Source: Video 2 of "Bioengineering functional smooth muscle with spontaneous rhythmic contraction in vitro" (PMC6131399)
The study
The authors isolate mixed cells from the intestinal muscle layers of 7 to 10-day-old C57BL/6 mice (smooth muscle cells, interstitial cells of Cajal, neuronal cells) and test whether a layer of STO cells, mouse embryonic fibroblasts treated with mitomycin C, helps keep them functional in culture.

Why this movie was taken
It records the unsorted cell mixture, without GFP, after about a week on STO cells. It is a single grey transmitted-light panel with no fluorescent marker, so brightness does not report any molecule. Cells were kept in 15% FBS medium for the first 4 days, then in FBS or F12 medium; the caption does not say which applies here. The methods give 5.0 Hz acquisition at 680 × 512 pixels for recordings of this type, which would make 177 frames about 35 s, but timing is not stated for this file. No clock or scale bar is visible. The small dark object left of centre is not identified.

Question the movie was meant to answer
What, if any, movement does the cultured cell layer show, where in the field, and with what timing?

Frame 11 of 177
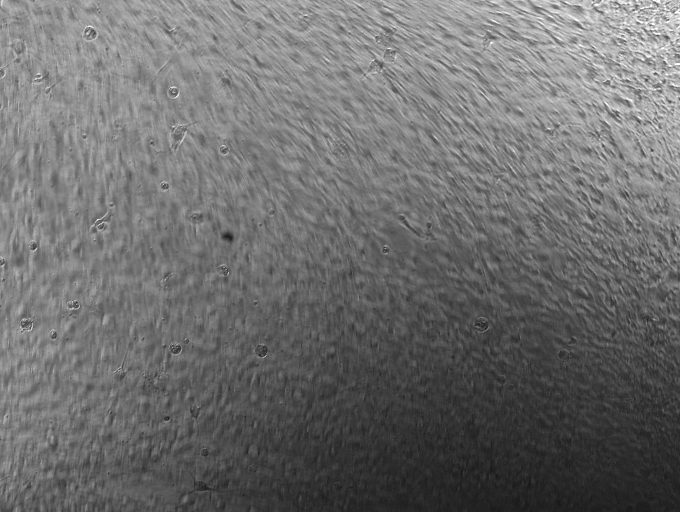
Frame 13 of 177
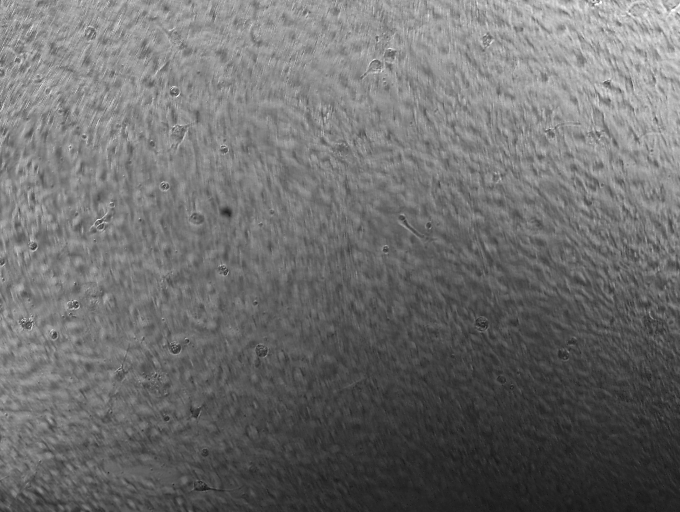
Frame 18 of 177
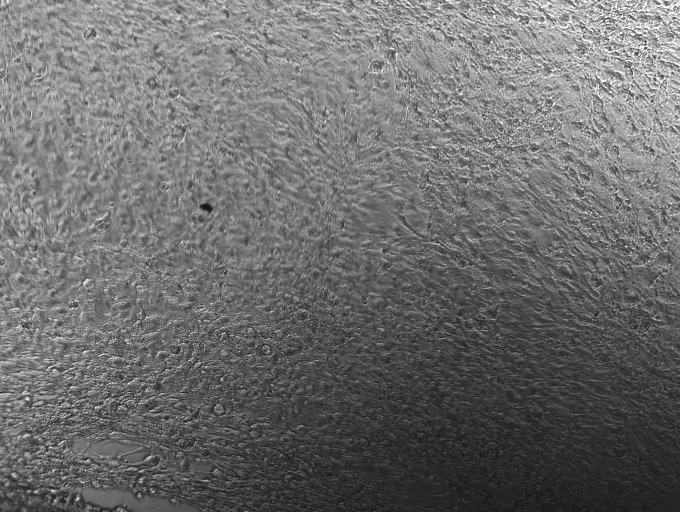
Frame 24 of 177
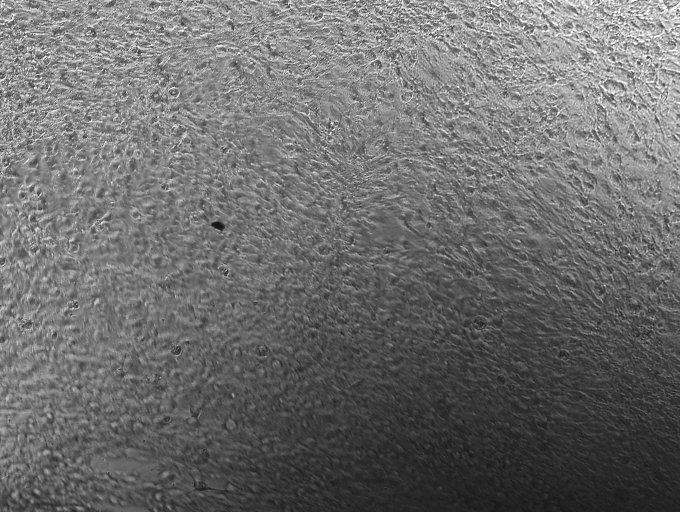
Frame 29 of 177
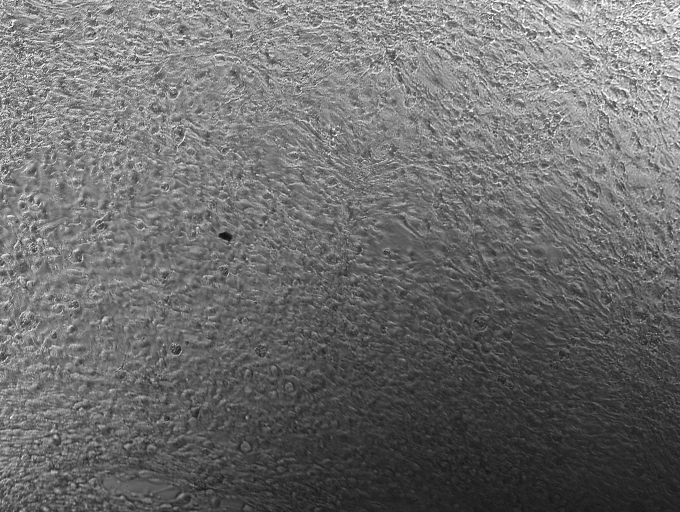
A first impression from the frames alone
The upward pull first leads, then coincides with, then lags the leftward pull. Seen: upward and leftward onsets fall near frames 9 and 13 in beat 1, both near 37 in beat 2, and near 130 and 121 in beat 6. The upward pull therefore shifts from about 4 frames early to simultaneous to about 9 frames late, and it is not seen in beats 3 to 5. The leftward interval stays at 20 to 24 frames, while the only consecutive upward interval is 28. Inference: this is what two oscillators with different natural periods and weak coupling would do. The upward group may also drop out when it falls at a refractory phase of the other. The right-and-down swings near frames 63, 103 and 169 might be further events on a second rhythm, but that is a guess. One pacemaker with variable conduction is the alternative.

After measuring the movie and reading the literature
Gut muscle sheet's two pulls change order
A cultured layer of gut muscle cells is tugged left seven times and upward three times, and the upward tug comes first just before, then roughly together with, then well after a leftward one, but three upward tugs are too few to show that each direction keeps its own clock.

The tests that would decide the mechanism, longer recording and imaging of where each contraction starts, cannot be run on this movie. The cause therefore stays open.

What is seen is clear. The sheet is pulled left seven times, strongest at lower left, every 21.8 +/- 1.4 frames, which would be 0.23 Hz at 5 Hz and matches the paper's reported range. It is pulled upward three times. The upward pull starts 3.5 frames before a leftward pull, then within about 3 frames of one, then 8.5 frames after one. That ordering held in 15 of 15 pairings of regions and at five onset thresholds, so it is not a choice of region or cut-off. Which pull leads in beat 2 does depend on where one looks. Tracking agreed with the dark object, and within single events one part of the sheet is nearly still while another moves about 39 pixels, so the tissue deforms and the dish is not just moving.

Beats 3 to 5 have no full-size upward pull; the sheet goes slightly down. A weak upward pull in beats 4 and 5, however, cannot be excluded. The third upward pull is itself only 0.27 of the second, not far above the 0.23 left over in beat 4.

The simplest reading is that more than one region pulls on the sheet, in no fixed order. Two separate clocks are not shown. Three upward pulls give intervals of 28 and 91 frames, which a constant period does not fit, and a loose tolerance would accept 42% of random third events. The three upward pulls may not share one source, since their deformation patterns agree poorly (0.38, 0.47, -0.29), while leftward pulls 3 to 7 agree at 0.78 to 0.96. Refractory dropout has no support. The fast right-and-down swings follow leftward pulls by 5 to 7 frames in 3 of 3, so they look tied to that beat.

Of two testable companion movies, Video 3 shows weak variation in order, without steady drift, and Video 4 shows a single regular beat.

The paper gives only mean frequency for this culture; all six main figures were viewed. Intact mouse intestine is already described as weakly coupled pacemakers that slip and drop beats, and sphincter slices hold several pacemakers rarely in phase. What remains new is three lags in one flat culture: a thin new case of a known kind.

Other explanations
(1) Two weakly coupled oscillators with different periods (the first reader's; a subset of the above), about 0.25. For: lag moves one way over 3 pulls. Against: a constant 28.1-frame period misses the third pull (3 cycles need 30.3, 4 need 22.7), and with +/-2 frames per cycle 42% of randomly placed third events would fit, so the test has little power. Refractory dropout: an upward pull fired near coincidence (beat 2) and at leftward phase 0.36 (beat 6), so it has no support. (2) One pacemaker with variable conduction or block, about 0.25: needs the order to reverse between beats 1 and 6. (3) Sporadic upward contractions with no rhythm, about 0.35: not excluded by 3 events. (4) Stretch-evoked contraction of one region by another, about 0.1: untested. (5) Dish or stage movement, below 0.03: at frames 13-17 displacement varies from 0.9 to 39 px across the field. (6) Right-and-down swings as a free second rhythm (the reader's guess): not favoured. Fast swings start at 42-43, 62-63 and 103, 5-7 frames after leftward onsets in 3 of 3; the weak swing near 167-169 has no clear leftward onset before it, so it is unassigned. Their direction in beats 3 and 5 is 129 and 134 degrees from the pull, against 158 and 178 for the slow recoils of beats 4 and 7, which hints at an active third pull, but the slow return of beat 6 has the same pattern as them (0.94-0.96), so recoil and active pull are not separated.

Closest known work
Nearest: PMC10844222 (passages opened): anal sphincter slices hold several fixed calcium pacemaker sites 'rarely synchronized in phase'. Same: several unlocked sources in one smooth muscle sheet. Differs: native slice, calcium, pacemaking in muscle cells and not ICC. PMC7494877 and PMC4740389, passages opened: mouse small intestine as weakly coupled ICC oscillators with phase slips and dropped beats at low coupling; this is the proposed mechanism already shown and modelled in intact bowel. PMC5931477 (passages opened): similar culture, clusters in a field measured one by one, periods mostly 2-5 s; no lag between clusters in the passages read. PMC4259486 (passages opened): cultured strips, waves that migrate or synchronise. Left as new: only that order changes between pulls in one flat re-aggregated culture, 3 lags in one 177-frame movie.

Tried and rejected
Dish or camera movement (non-uniform deformation). Repeated frames (none). Onset threshold or region choice as cause of the order (15 of 15 pairings at 5 thresholds keep it). Fixed-period upward rhythm (does not fit; weak test). One reproducible upward source (not supported). Hidden upward pulls in beats 3-5: full-size excluded, weak ones not. Right-down swings as an independent rhythm (3 of 3 fast ones follow leftward pulls by 5-7 frames). My first statement that the changing order was absent from Video 3 was too strong and is withdrawn, as is my earlier figure for variation across the field.

